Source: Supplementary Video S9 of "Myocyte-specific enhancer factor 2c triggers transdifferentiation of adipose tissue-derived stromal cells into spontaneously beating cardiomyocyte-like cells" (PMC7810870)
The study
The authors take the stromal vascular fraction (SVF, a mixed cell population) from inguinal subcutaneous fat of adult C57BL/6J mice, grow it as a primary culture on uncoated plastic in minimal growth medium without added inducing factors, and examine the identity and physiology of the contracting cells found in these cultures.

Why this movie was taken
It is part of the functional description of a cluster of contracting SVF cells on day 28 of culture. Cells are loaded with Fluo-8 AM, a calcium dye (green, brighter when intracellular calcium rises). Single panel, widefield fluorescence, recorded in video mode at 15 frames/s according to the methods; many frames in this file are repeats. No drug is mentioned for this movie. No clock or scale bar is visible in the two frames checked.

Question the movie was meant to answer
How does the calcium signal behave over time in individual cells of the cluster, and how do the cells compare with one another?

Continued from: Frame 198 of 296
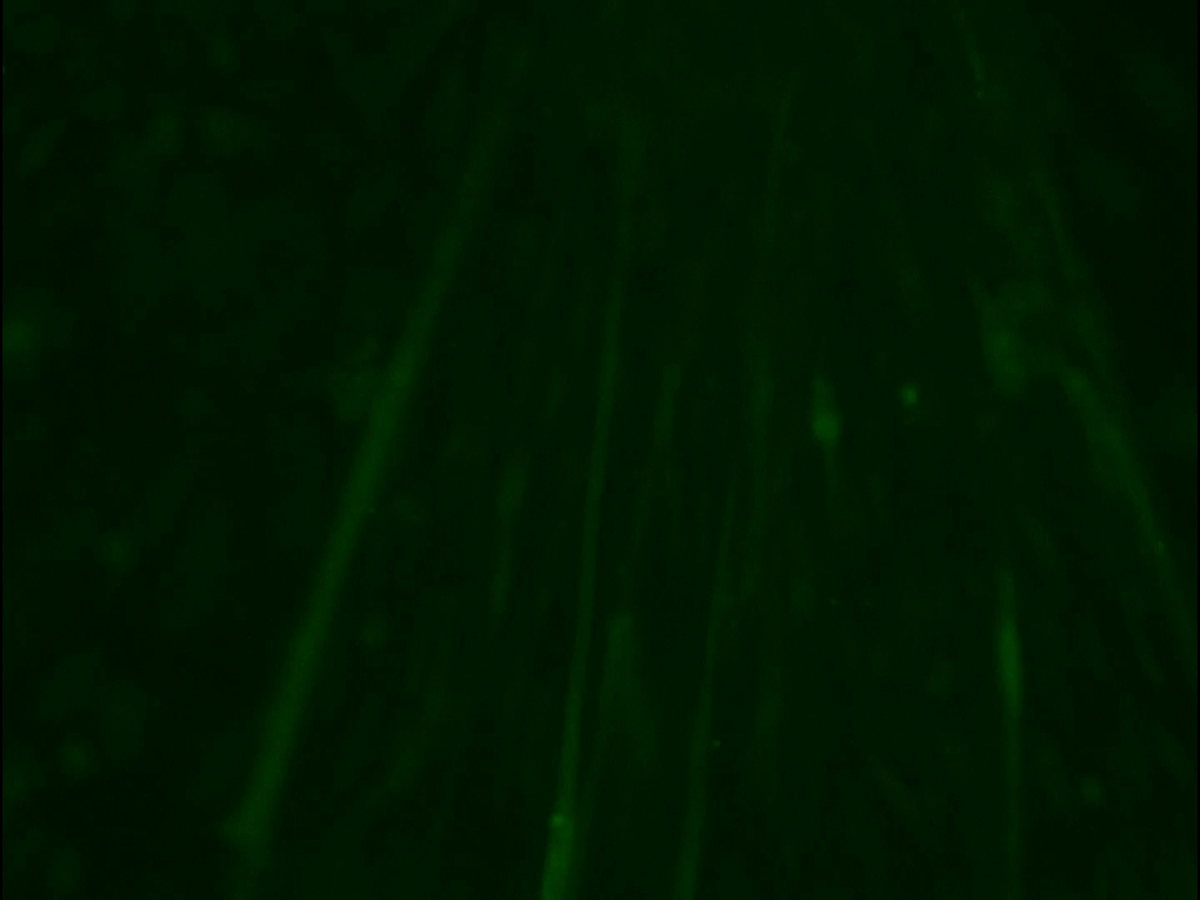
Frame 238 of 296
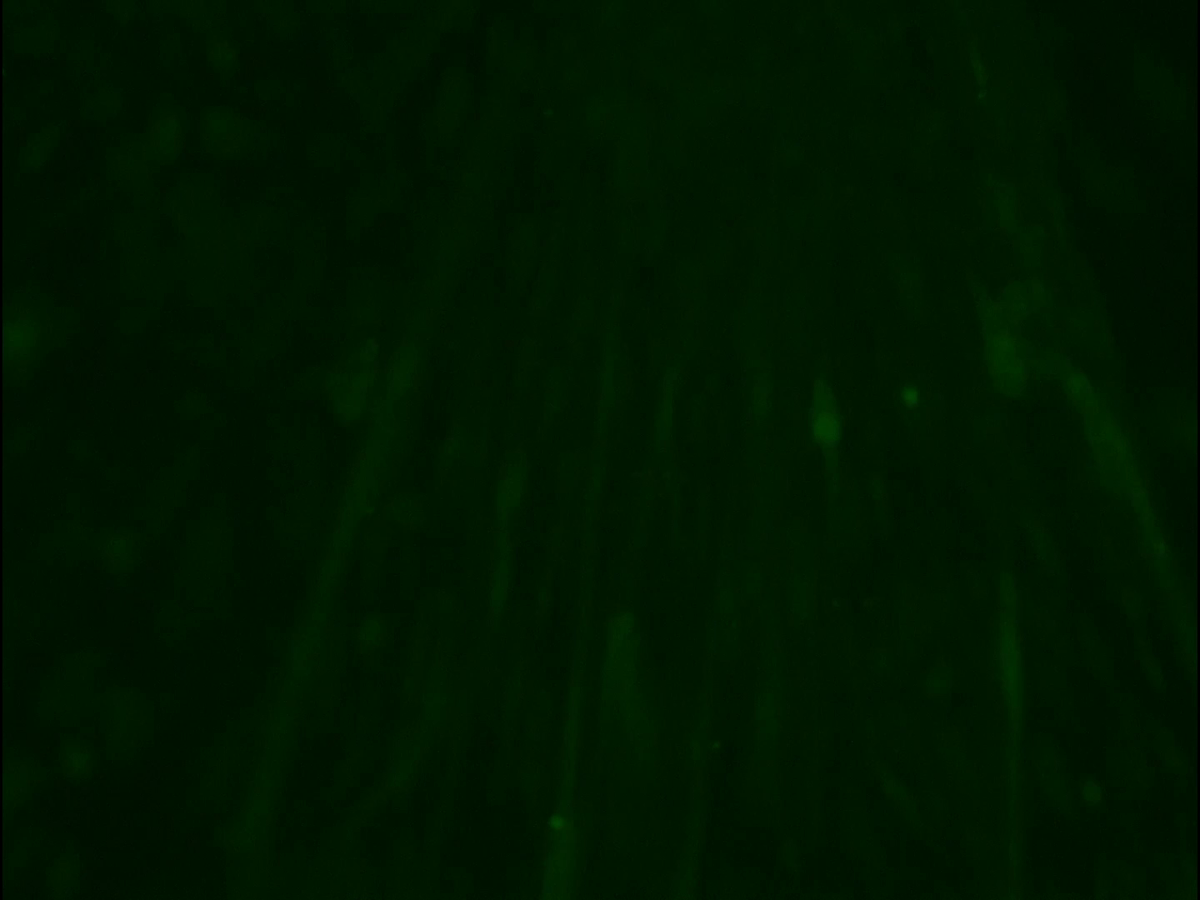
The responding fibres pump calcium down through a long silence, and the cluster does not fire again. Fluo-8 in the left outer fibre falls by about a third of its remaining rise with each new image, so halving takes a little under one second at the stated frame rate, and it is still settling at the end. The brightest central fibre loses more than half at its first step and is near its floor while the left outer fibre still carries a clear signal. Thickness alone would scale the brightness of a cell without slowing its fractional decline, so the left outer fibre probably does clear calcium more slowly. The lower-right fibre also dims, and the thin upper-right fibre becomes almost invisible.

The spindle-shaped cell, rounded body and bright spot on the central fibre drift only slightly further from the convergence region, so the last residual tension is probably released early while calcium continues to fall. The spindle cell, thick right-hand cell and neighbouring stromal cells keep their signal, which again argues against bleaching.

This pause is already at least as long as the earlier long ones. No responding fibre fires alone, even with calcium this low, so slow clearance or refilling in individual cells probably does not set the rhythm; the shared trigger itself seems to be silent.

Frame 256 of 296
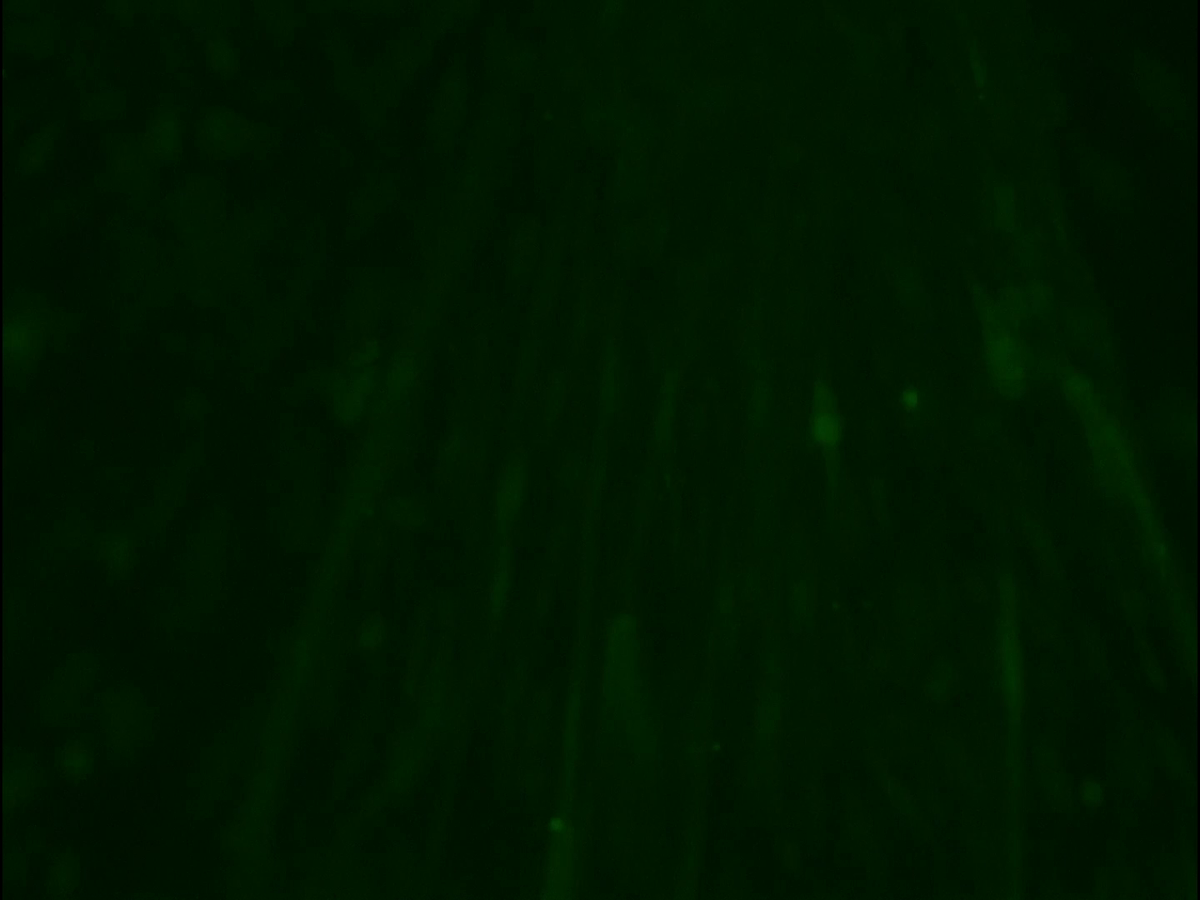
The cluster stays silent, and its fibres are probably close to resting calcium. The left outer fibre still loses a little Fluo-8 signal, slowly and with some flicker. The brightest central and lower-right fibres barely change, as expected when SERCA uptake and extrusion nearly balance resting calcium entry and leak. The rounded body and the bright spot on the central fibre creep very slightly further from the convergence region, so almost no active tension seems to remain. The spindle-shaped cell and stromal cells stay steady.

This is now the longest pause seen, even allowing for repeated frames, and no responding fibre fires alone or shows a ramp in calcium. The fibres therefore do not visibly keep independent rhythms when the shared drive stops; a pacemaking cell or coupled group, possibly outside the field, may be quiet.

My last note dismissed store refilling too readily: low cytosolic calcium does not reveal how full the stores are, although the earlier closely spaced firings show that such long recovery is not always required.

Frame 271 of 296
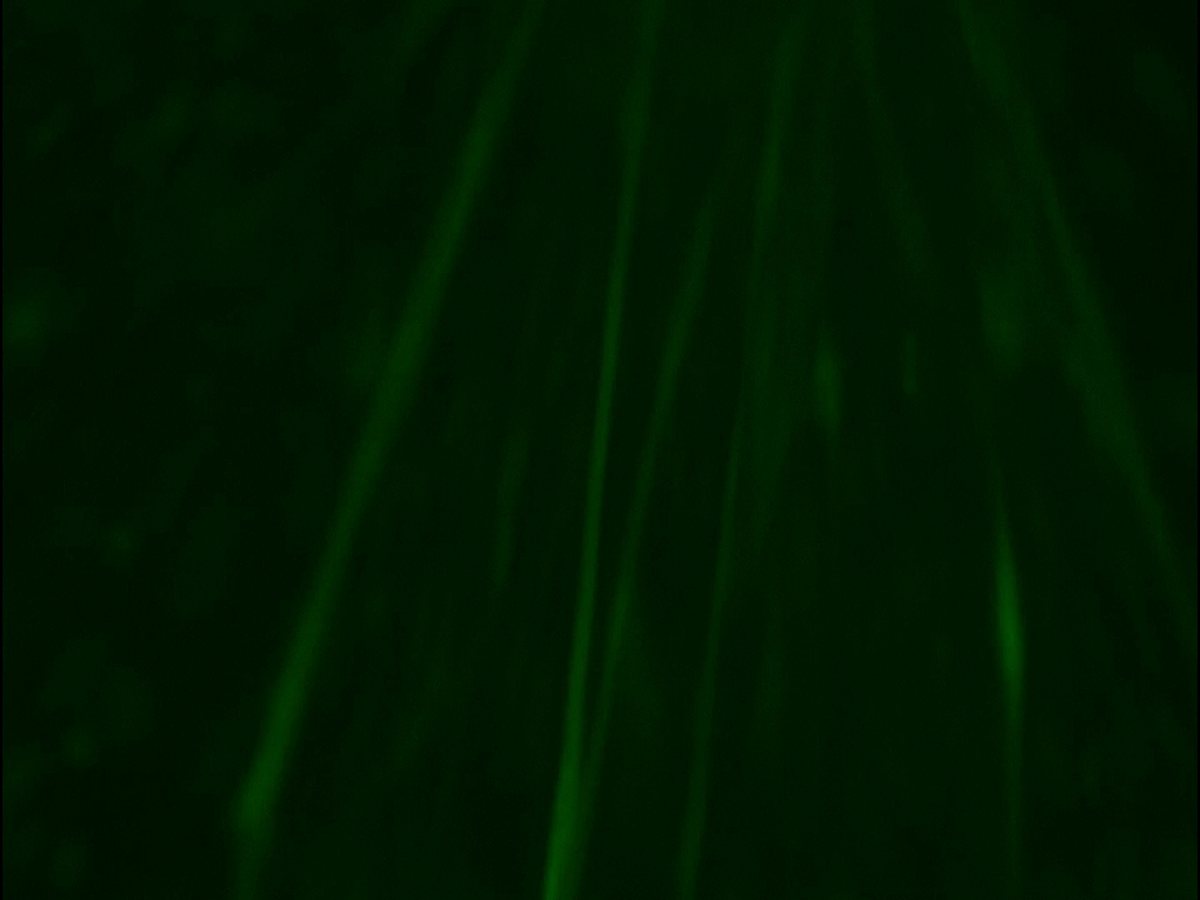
The cluster ends its longest pause by firing again, and the same fibres raise cytosolic calcium together. This time the onset is caught in two stages. Fluo-8 first climbs along the left outer, central and lower-right fibres, to roughly half of its full rise, while the rounded body and the bright spot on the central fibre still lie mainly at their resting places. Then the left outer, brightest central and lower-right fibres brighten further, the upper-right fibre shows clearly, and the rounded body streaks toward the convergence region as the cells shorten. Because the first rise occurs with the cells near their resting length, a focus change from shortening cannot explain it.

A faint second mark of the rounded body already lies toward the convergence region in the first image, so that exposure spans the onset and includes the start of shortening. Calcium is well raised although the body spent only a small part of the exposure displaced. This fits excitation-contraction coupling, in which released calcium must bind the contractile filaments before force develops, but the lead is suggestive, not measured.

No travelling front or leading fibre is resolved. The joint restart shows that the silence was a pause in the shared drive, with the stores still able to supply release. Coupling and a common trigger remain inseparable.

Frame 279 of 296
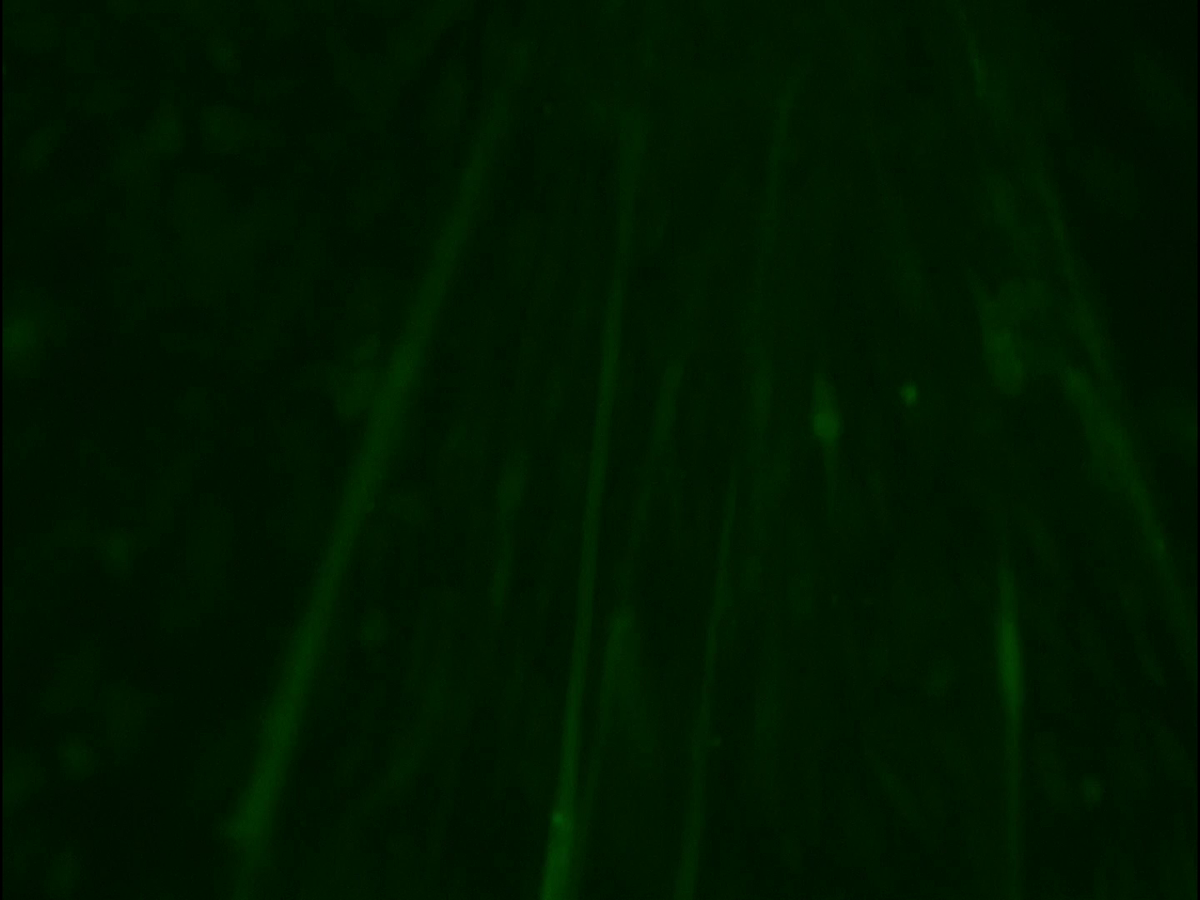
The cluster relaxes from the twitch that ended its long pause, and the fibres have cleared very different shares of the released calcium. The rounded body changes from a streak to a compact spot, the spindle-shaped cell swings away from the convergence region, and the lower-right fibre's bright part shifts the same way. With length nearly restored, the left outer fibre still holds about two thirds of its Fluo-8 rise, the lower-right fibre over half and the brightest central fibre nearly half. Calcium, or its binding to the dye, again outlasts most of the movement in these cells. The steady picture just before is repeated frames, not a calcium plateau.

The neighbouring central fibre, in contrast, has lost about four fifths, and the segments near the convergence region lose most of theirs. This pattern persists after a long rest, which supports lasting differences in SERCA uptake or extrusion. The spindle cell, thick right-hand cell and stromal cells sharpen, so defocus or bleaching cannot easily explain the fibres' dimming. No fibre refires.

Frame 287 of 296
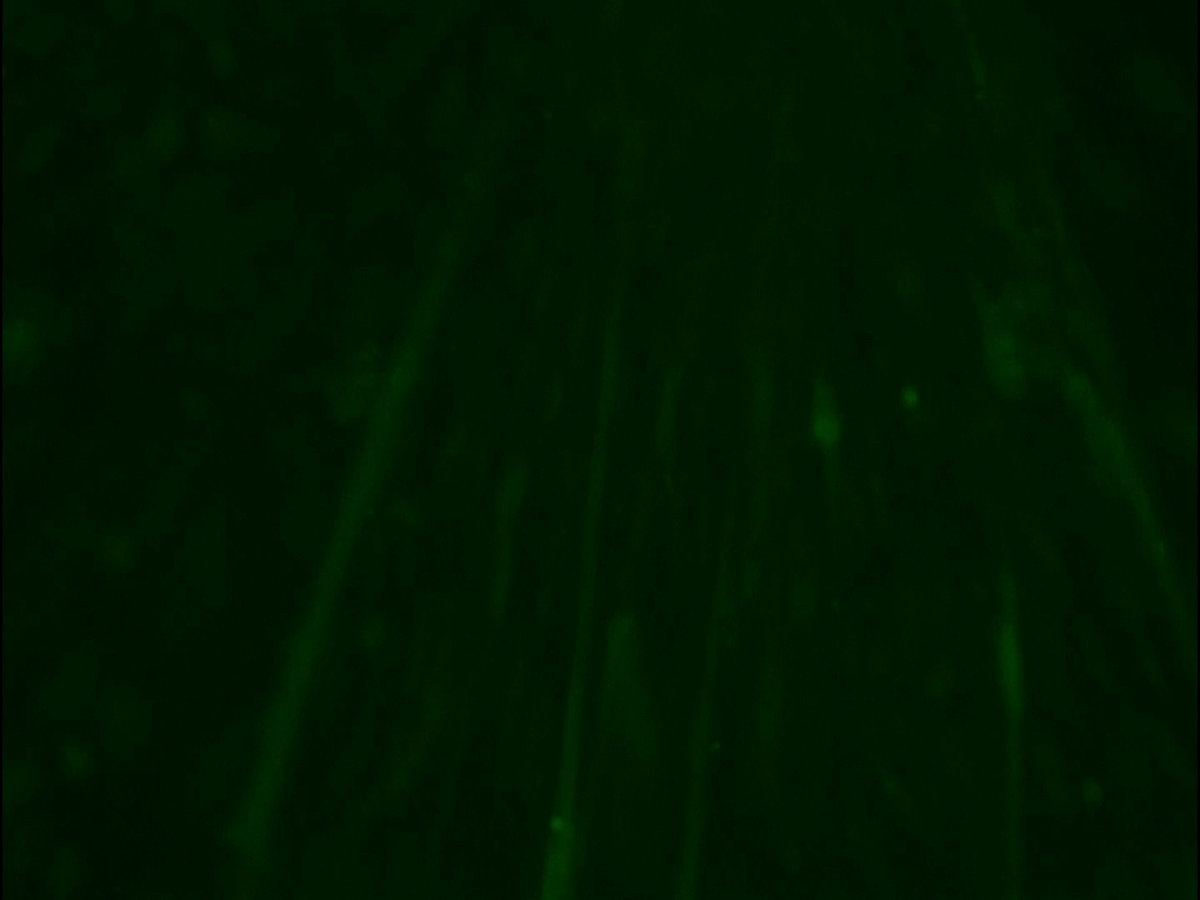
The fibres continue to clear calcium after the cluster has already relaxed. Fluo-8 falls in one image step along the left outer, brightest central and lower-right fibres, and the segments near the convergence region sink almost to background while the thin upper-right fibre becomes faint. The left outer fibre loses about two fifths of its remaining signal in that step, the lower-right fibre half and the brightest central fibre rather more, close to their behaviour after earlier firings. The steady signal before the step is repeated frames.

The rounded body, spindle-shaped cell and bright spot on the central fibre shift only slightly further from the convergence region during this drop. Most of the lengthening therefore came before this part of the calcium fall, consistent with crossbridges releasing while SERCA and extrusion continue, or with a lag in the dye. The small remaining shift looks like elastic recoil.

The left outer fibre again stays visible longest. Its smaller fractional loss points to slower clearance, with thickness perhaps adding to how easily it is seen. The spindle cell, thick right-hand cell and stromal cells keep their signal, which argues against bleaching, and no fibre refires.

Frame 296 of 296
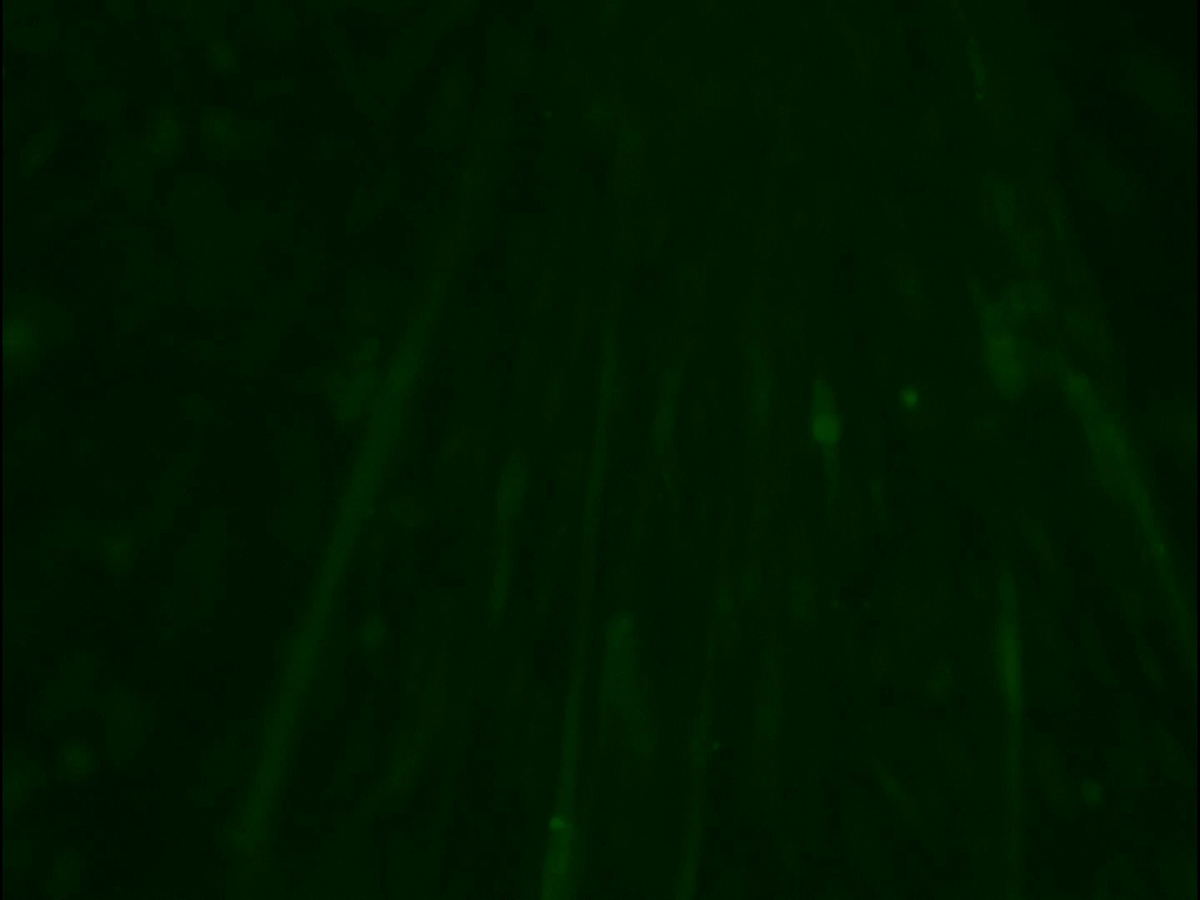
The fibres end the movie still clearing calcium, with the cluster relaxed and no new firing. In the one distinct new image, the left outer fibre loses about a quarter of its remaining Fluo-8 signal and the brightest central and lower-right fibres nearly half, while the neighbouring central fibre is already near its floor. The rounded body and the bright spot on the central fibre hold their places, so the remaining calcium fall probably lies below the level needed for visible force. The spindle-shaped cell, thick right-hand cell and stromal cells keep their signal, so the fibres' dimming reports calcium removal rather than bleaching.

Across the movie, the responding fibres start each transient together at irregular intervals, yet clear calcium at different speeds that recur from one firing to the next. Shared excitation therefore sets the timing, and each cell's own handling probably shapes its decay. Whether gap junctions, a common pacemaker or mechanical pull links them is not resolved, and joint firing alone does not establish cardiac or skeletal identity.

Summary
The cluster works as a group of long contractile cells that share a start signal but clear calcium individually. At each firing, cytosolic calcium rises along whole fibres within one or two distinct images, and the cells shorten toward the region where they converge. This probably reflects depolarisation triggering sarcoplasmic reticulum release. Calcium then falls by a roughly constant fraction per image, as SERCA uptake plus extrusion would produce.

The opening image catches the cluster shortened with calcium high; by frame 81 the fibres are long and dim. Six further firings begin at frames 28 (full strength at 36), 84, 101, 149, 182 and 263 (full at 271). At 15 frames/s these fall near 1.8, 5.5, 6.7, 9.9, 12.1 and 17.5 s. New images come evenly, about every eight frames (0.5 s), so the gaps of roughly 3.7, 1.1, 3.2, 2.2 and 5.4 s are truly unequal, although each onset is known only to about half a second. The longest silence let calcium sink lowest. The movie ends in another decay, with the left outer fibre still brighter at frame 296 than at 238.

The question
The movie answers largely, within its coarse sampling. Individual fibres show abrupt calcium rises followed by slower decay, at irregular intervals. The left outer, central, lower-right and thin upper-right fibres rise together (frames 84, 149, 182, 263–271), and none visibly fires alone during the pauses. They differ in recovery. After the firing at frame 182, the neighbouring central fibre loses more than half of its rise within one image, the brightest central fibre nearly half, the lower-right fibre about a fifth and the left outer fibre only about a sixth. Later, the left outer signal halves in a little under one second and the brightest central signal in about half that time. The spindle-shaped and thick right-hand cells show no clear transient. Joint timing suggests coupling or a common trigger, but cannot separate them. Delays shorter than one image, the peak and its true rise time, and absolute calcium levels remain unresolved.

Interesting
Neighbouring fibres restart together yet clear calcium in a recurring order. I am fairly sure of this, because fractional decline should not depend on thickness. Different SERCA or sodium-calcium exchanger activity, or different maturity, could cause it. Such differences do not argue against coupling: adjacent cells of the intact mouse heart also differ in calcium decay, by 30–60% (PMC4290493). Faster ratiometric imaging with SERCA or exchanger block, then staining the same cells, would test the cause.

The spindle-shaped cell and rounded body move with each twitch without brightening, so active neighbours probably drag them. I am fairly confident of this. Motion-corrected imaging during myosin inhibition should abolish their movement while the fibres' transients persist; direct stimulation would show whether the spindle cell is excitable.

Firing intervals vary widely, and all visible responders pause together. In the low-magnification phase-contrast movie of a day-28 culture, fibres radiating from a dense cell mass also pull together at uneven intervals, so the irregularity is probably not caused by the fluorescence imaging. In the day-14 Fluo-8 movie, many elongated cells instead fire at different moments, so joint firing is not a by-product of the dye method. It may develop as cells gather into a cluster, but two cultures cannot show that. An unstable pacemaker, or intermittent conduction from cells outside the field, could explain the pauses; I am moderately sure of the shared pause, not of its source. Wide-field voltage imaging, a gap-junction blocker and cutting links between fibres would distinguish these, and myosin inhibition would test a mechanical trigger. Removing external calcium would test identity: it stopped beating tube-shaped cells in a similar mouse culture, a cardiac-like trait (PMC4206990).

